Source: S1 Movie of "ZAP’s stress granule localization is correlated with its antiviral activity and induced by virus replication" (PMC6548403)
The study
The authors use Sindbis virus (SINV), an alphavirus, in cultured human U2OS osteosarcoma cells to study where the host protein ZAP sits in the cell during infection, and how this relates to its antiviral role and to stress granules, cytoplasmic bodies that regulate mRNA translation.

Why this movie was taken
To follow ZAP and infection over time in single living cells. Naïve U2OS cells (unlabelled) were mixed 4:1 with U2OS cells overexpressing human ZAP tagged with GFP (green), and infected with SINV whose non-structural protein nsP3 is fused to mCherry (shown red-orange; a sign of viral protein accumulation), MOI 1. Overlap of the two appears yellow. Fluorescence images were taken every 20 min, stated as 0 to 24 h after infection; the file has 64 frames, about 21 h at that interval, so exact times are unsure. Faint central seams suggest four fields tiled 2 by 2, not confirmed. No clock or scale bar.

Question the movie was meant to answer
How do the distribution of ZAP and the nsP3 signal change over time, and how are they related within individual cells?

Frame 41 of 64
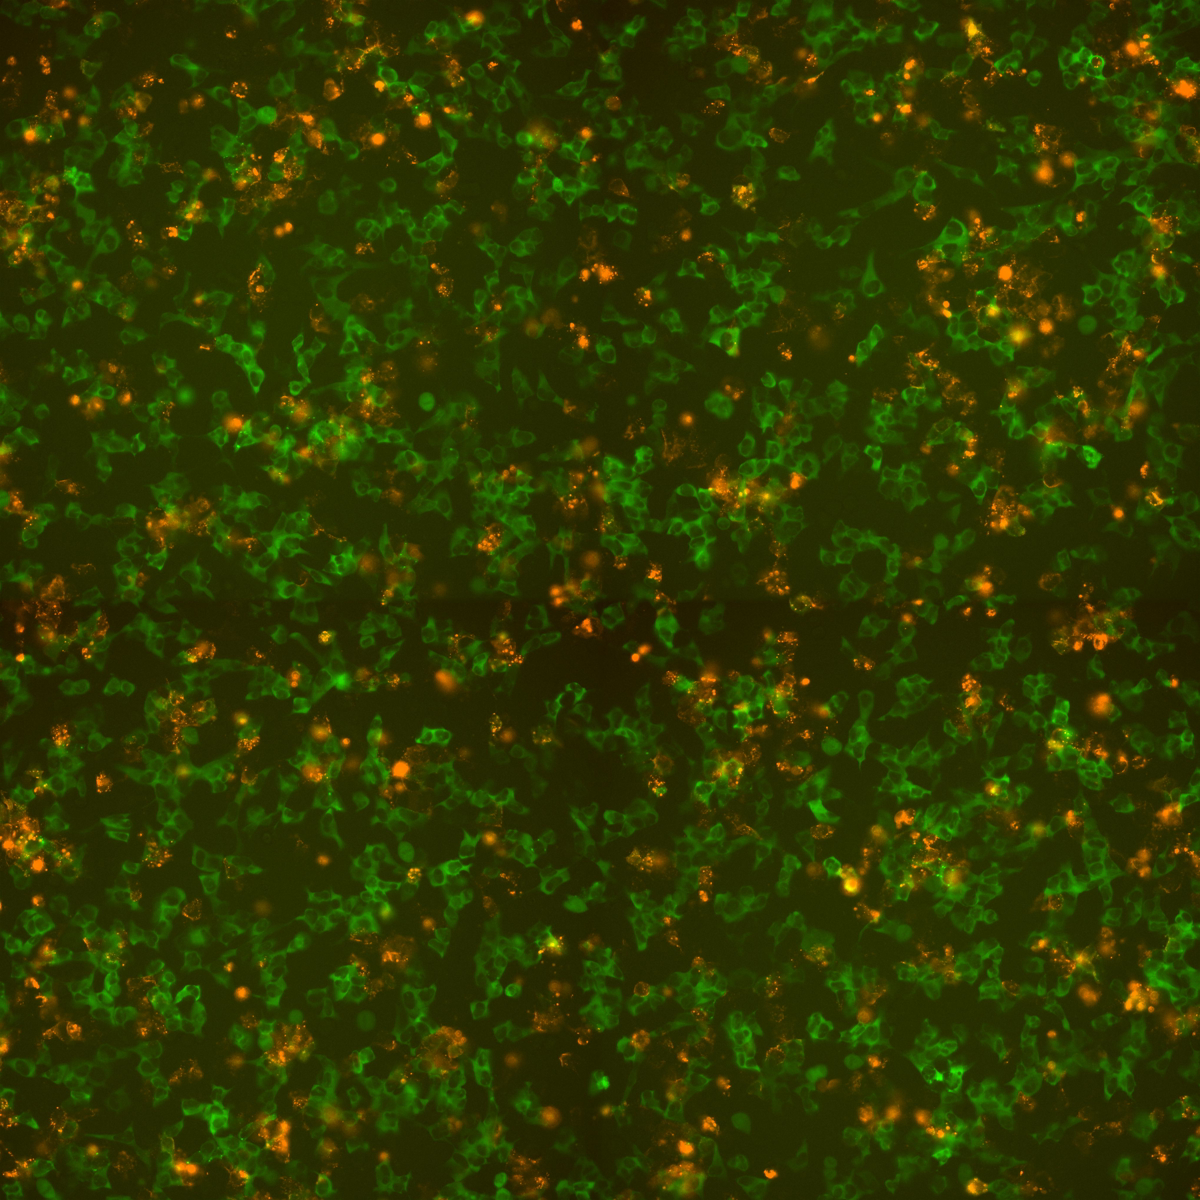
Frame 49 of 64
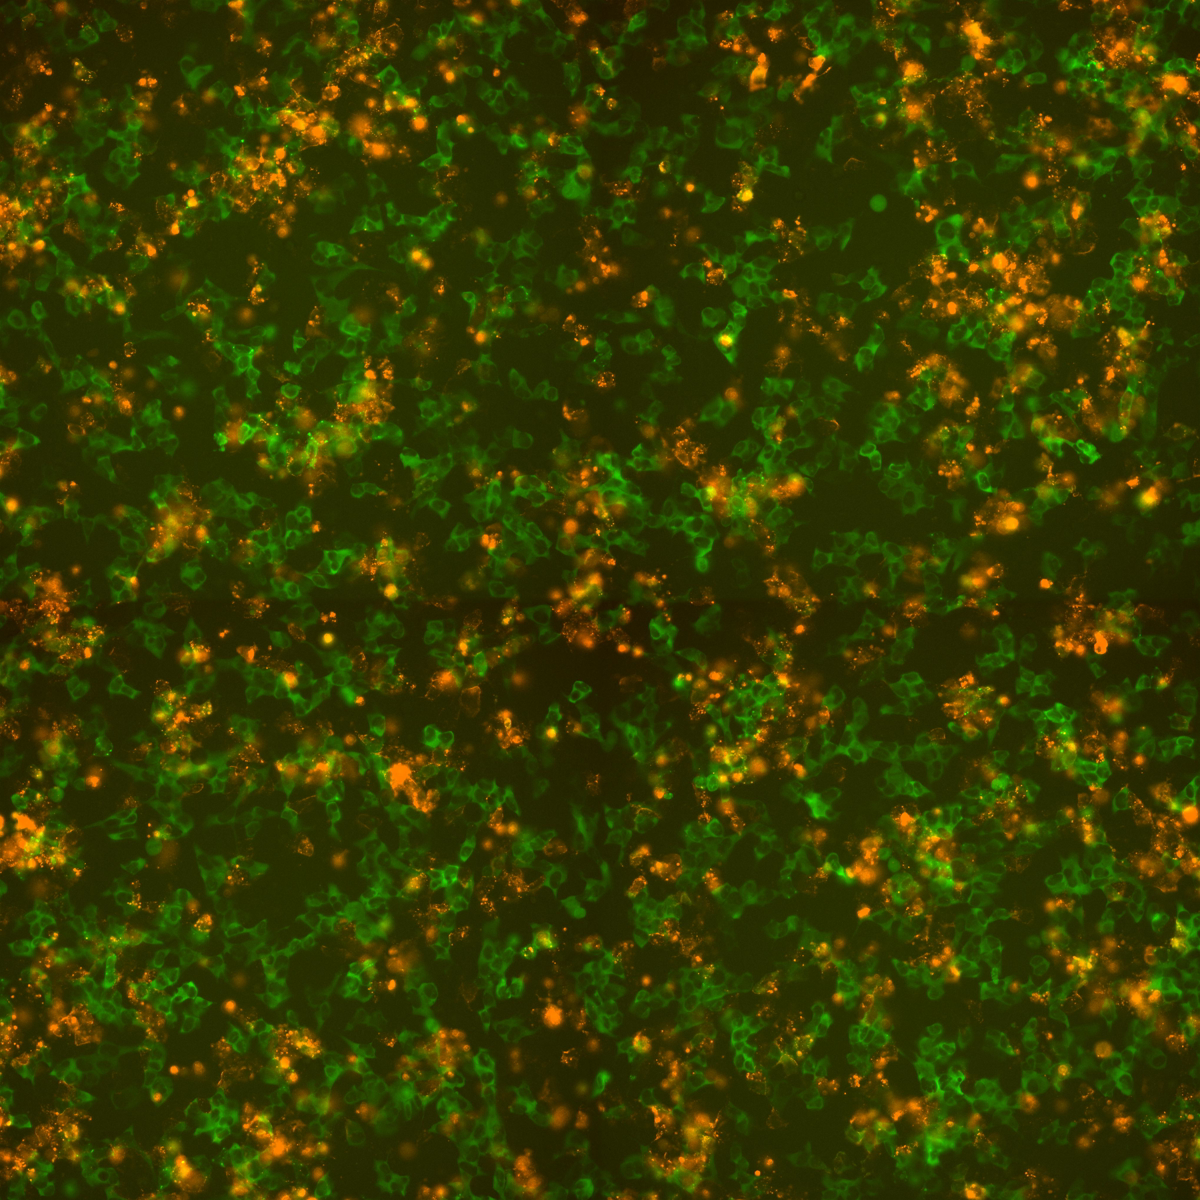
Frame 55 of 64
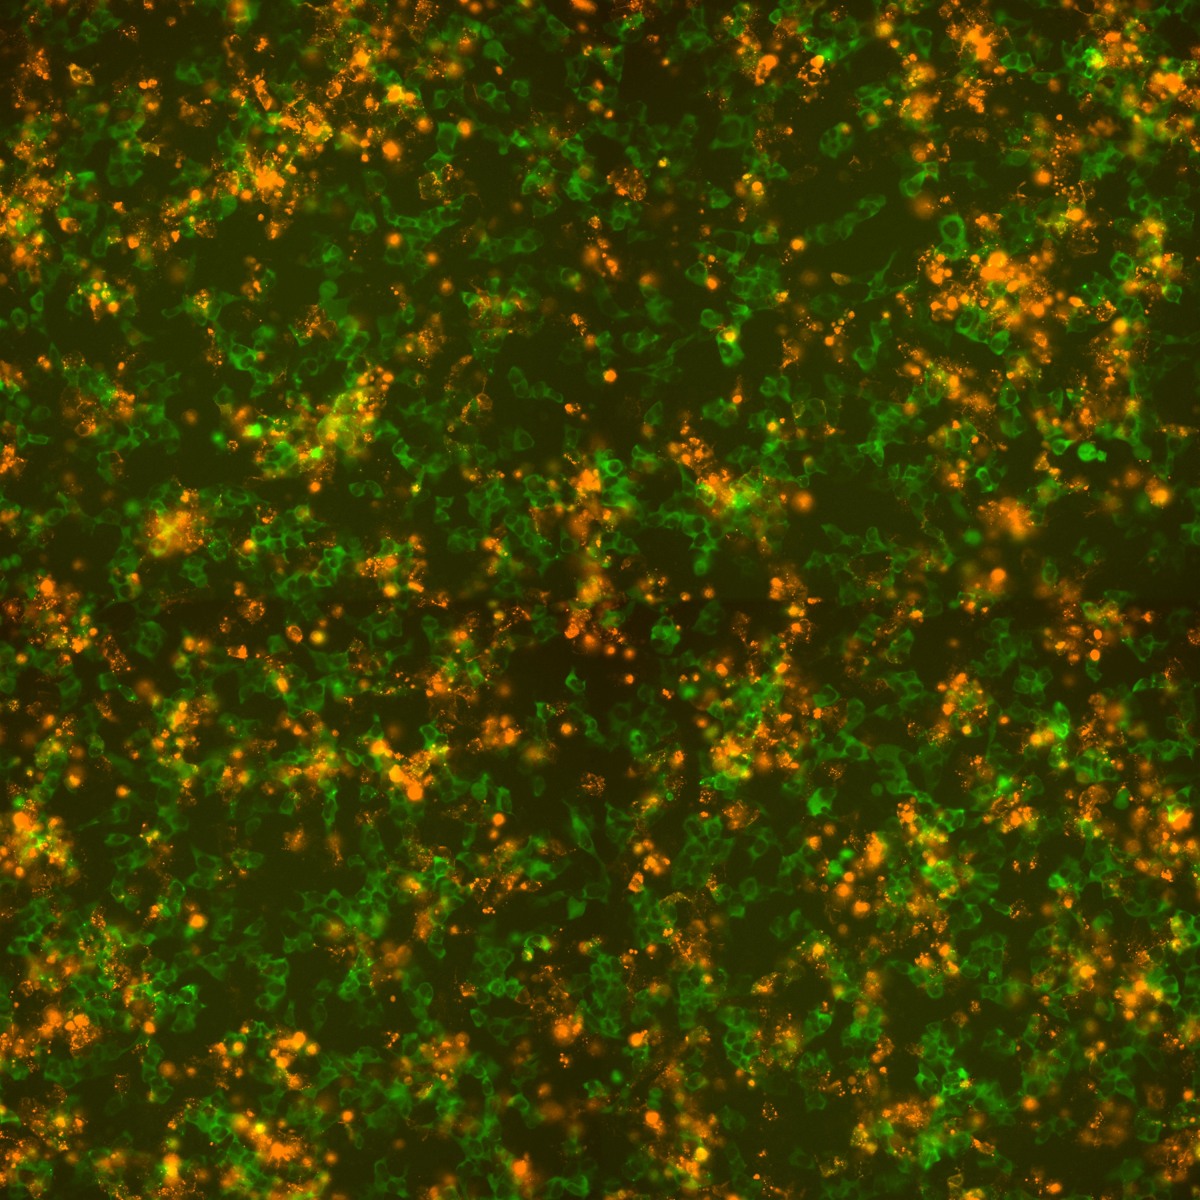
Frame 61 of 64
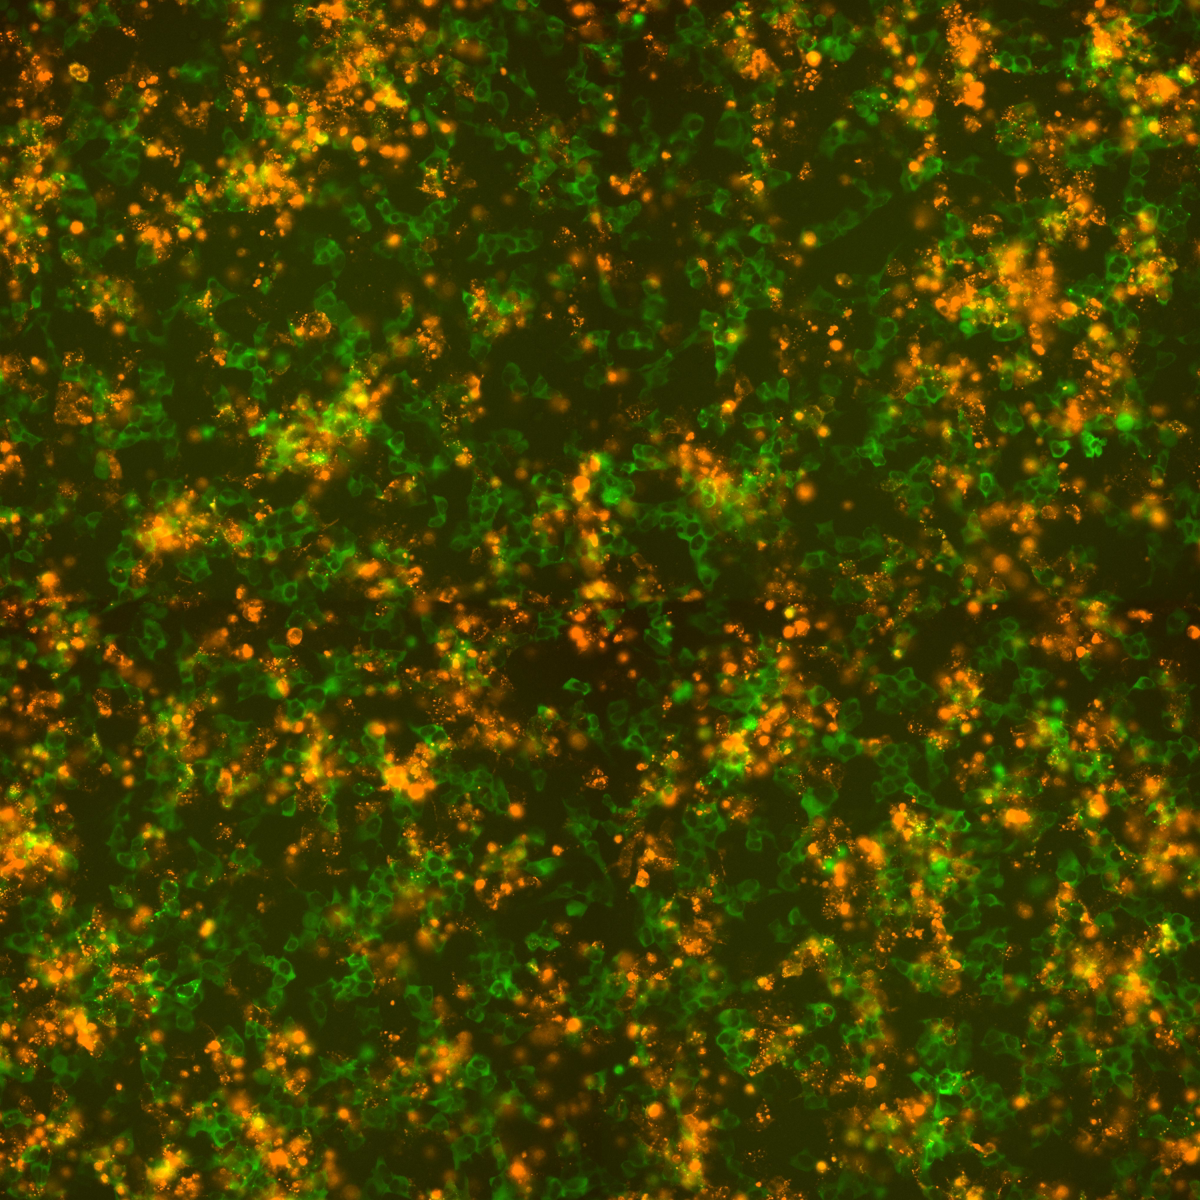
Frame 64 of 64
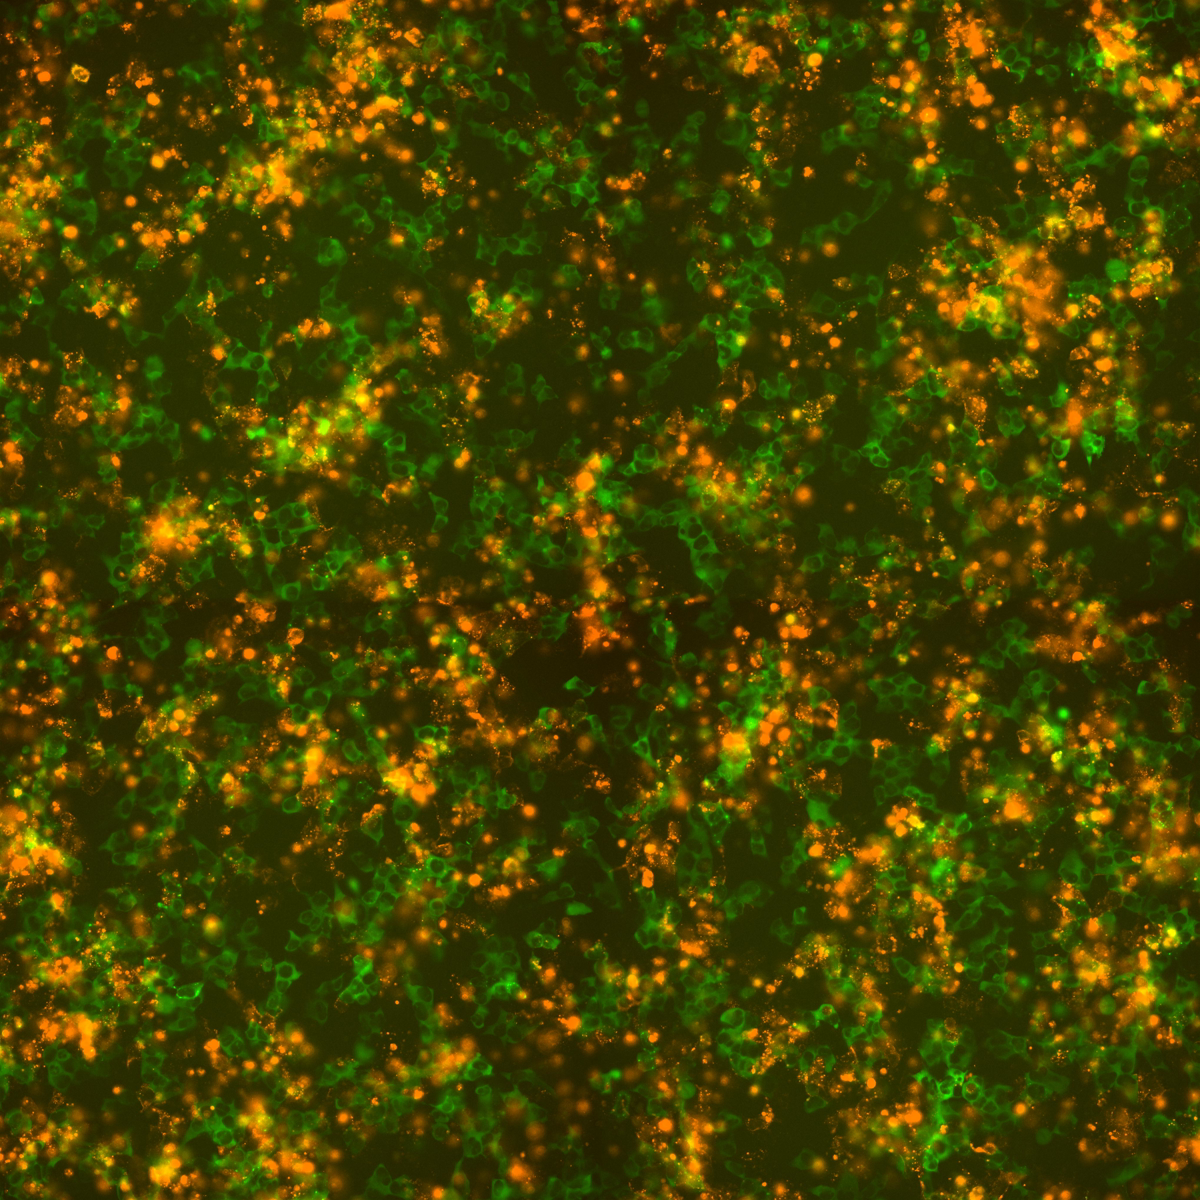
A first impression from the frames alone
ZAP dots come and go in a cell that never shows nsP3. Seen: a row of ZAP dots forms, persists for roughly three hours and disappears; the cell stays nsP3-negative. Inference: this could be a cleared or aborted infection, which would make dot dissolution a single-cell mark of successful restriction, or a passing stress response to a neighbour. Only one clear case, and focus drift could hide dots.

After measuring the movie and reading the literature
Antiviral protein dots that come and go
In one cell beside a virus-infected cell, bright dots of the antiviral protein ZAP gathered, merged over a few hours and vanished without a clear build-up of viral protein in that cell, a behaviour the source paper already reports and counts.

First, what could not be tested: there is no viral RNA stain, z-stack, mutant or mock movie for this cell, so cause and clearance are inference.

The observation holds for one cell. The reader gave no coordinates, so I searched the upper half of the movie. Of four dotted cells or groups followed by eye, one clearly lost its dots while surviving: near x 630, y 212, directly below one nsP3-positive cell. Dots appear by about frame 40, form a row of three along the lower edge at frame 45, merge mainly into one bright body by frames 47-52, are faint at 54 and gone at 55-57: roughly 4.5 h at the stated interval. Dot contrast reaches 54 at frame 51 and falls to 19 at 55, though it rebounds to 26-27 at 56 and 58, and the automated detector both missed visible dots and returned one weak late peak. Adjacent cells keep their sharpness, which excludes a field-wide focus shift; this cell's own gradient drops 10-15%, so a local one stays possible. Of the other three, one shrank and rounded as if dying, one kept its dots to the end and one was too crowded to assign.

The cell shows no clear build-up of nsP3: inner red stays at 38-40 through frame 54 and 41-44 at 55-59 while the neighbour saturates. 'Never' is too strong. A red speck sits on the brightest dot at frame 51, a streak lies along the infected neighbour at 52-57, inner red reads 53 at frame 60, and a red body overlaps the cell at 62-64. Bleed-through or the neighbour could explain these; I cannot decide.

An aborted infection is the best explanation, from the paper's populations rather than this cell: over 70% of dotted cells held low viral RNA without nsP3, and UV-killed virus gave no dots (text). Follow-up after the dots is about 3 h, against the authors' 6 h, so late infection remains possible. Poly(I:C) alone gives dissolving dots, so dissolution is not specific to restricting live virus.

The paper reports this from this very movie: transient localization in the abstract, a cell gaining and losing dots in Fig 4C, 22 of 53 dotted cells infected and 31 not, and the hypothesis that ZAP prevents productive infection and so lets granules dissolve. What remains is one longer, merging episode, beyond the stated 1-2 h. The observation is real and ordinary for this system.

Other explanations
1. Delayed infection, nsP3 not yet visible (about 20%). For: 2-4 h lag, red speck, streak and late red body, inner red 53 at frame 60. Against: inner red near background through frame 57. 2. Cell-cycle-linked dissolution (about 5%). For: the cell looks round and even at frame 58, its neighbour divides at 52-53. Against: dots go about 3 frames before the rounding. 3. Stress or dsRNA response without infection of this cell (about 5%). For: poly(I:C) gives dots that dissolve. Against: replicon co-culture gave no dots (text). 4. Local focus or movement artefact (about 5%). For: single plane, 10-15% drop of gradient in the cell. Against: adjacent cells stay sharp, the dots first grew brighter and fewer.

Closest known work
PMC6548403 (opened; the source): same movie, same phenomenon, same interpretation. Left over: the episode here lasted about 4.5 h in 1 cell instead of the stated 1-2 h, and its dots merged. No other paper was opened. Seen in search results only: PMC7019544 (Sindbis-induced stress granules and ATG16L1), PMC5066959 (rabies virus stress granules), PMC4450067 (SFV blocks stress granules through G3BP); abstracts seen do not describe ZAP dots in single cells.

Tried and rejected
Automated dot counts, density searches and dot tracks did not by themselves isolate the cell: crowded areas and cell edges give many peaks, so they are not used as a dissolution rate. Other followed candidates: x 216, y 435, dots at frames 41-46, but the cell then shrinks and rounds as if dying; x 1090, y 290, dots appear from frame 46 after a division and persist to frame 64; x 1010, y 245, a few dots at about frames 46-53, too crowded to assign. A search for a clear early transient at x 320, y 430 found no convincing dots. No repeated frames: minimum frame difference 2.21 grey levels.

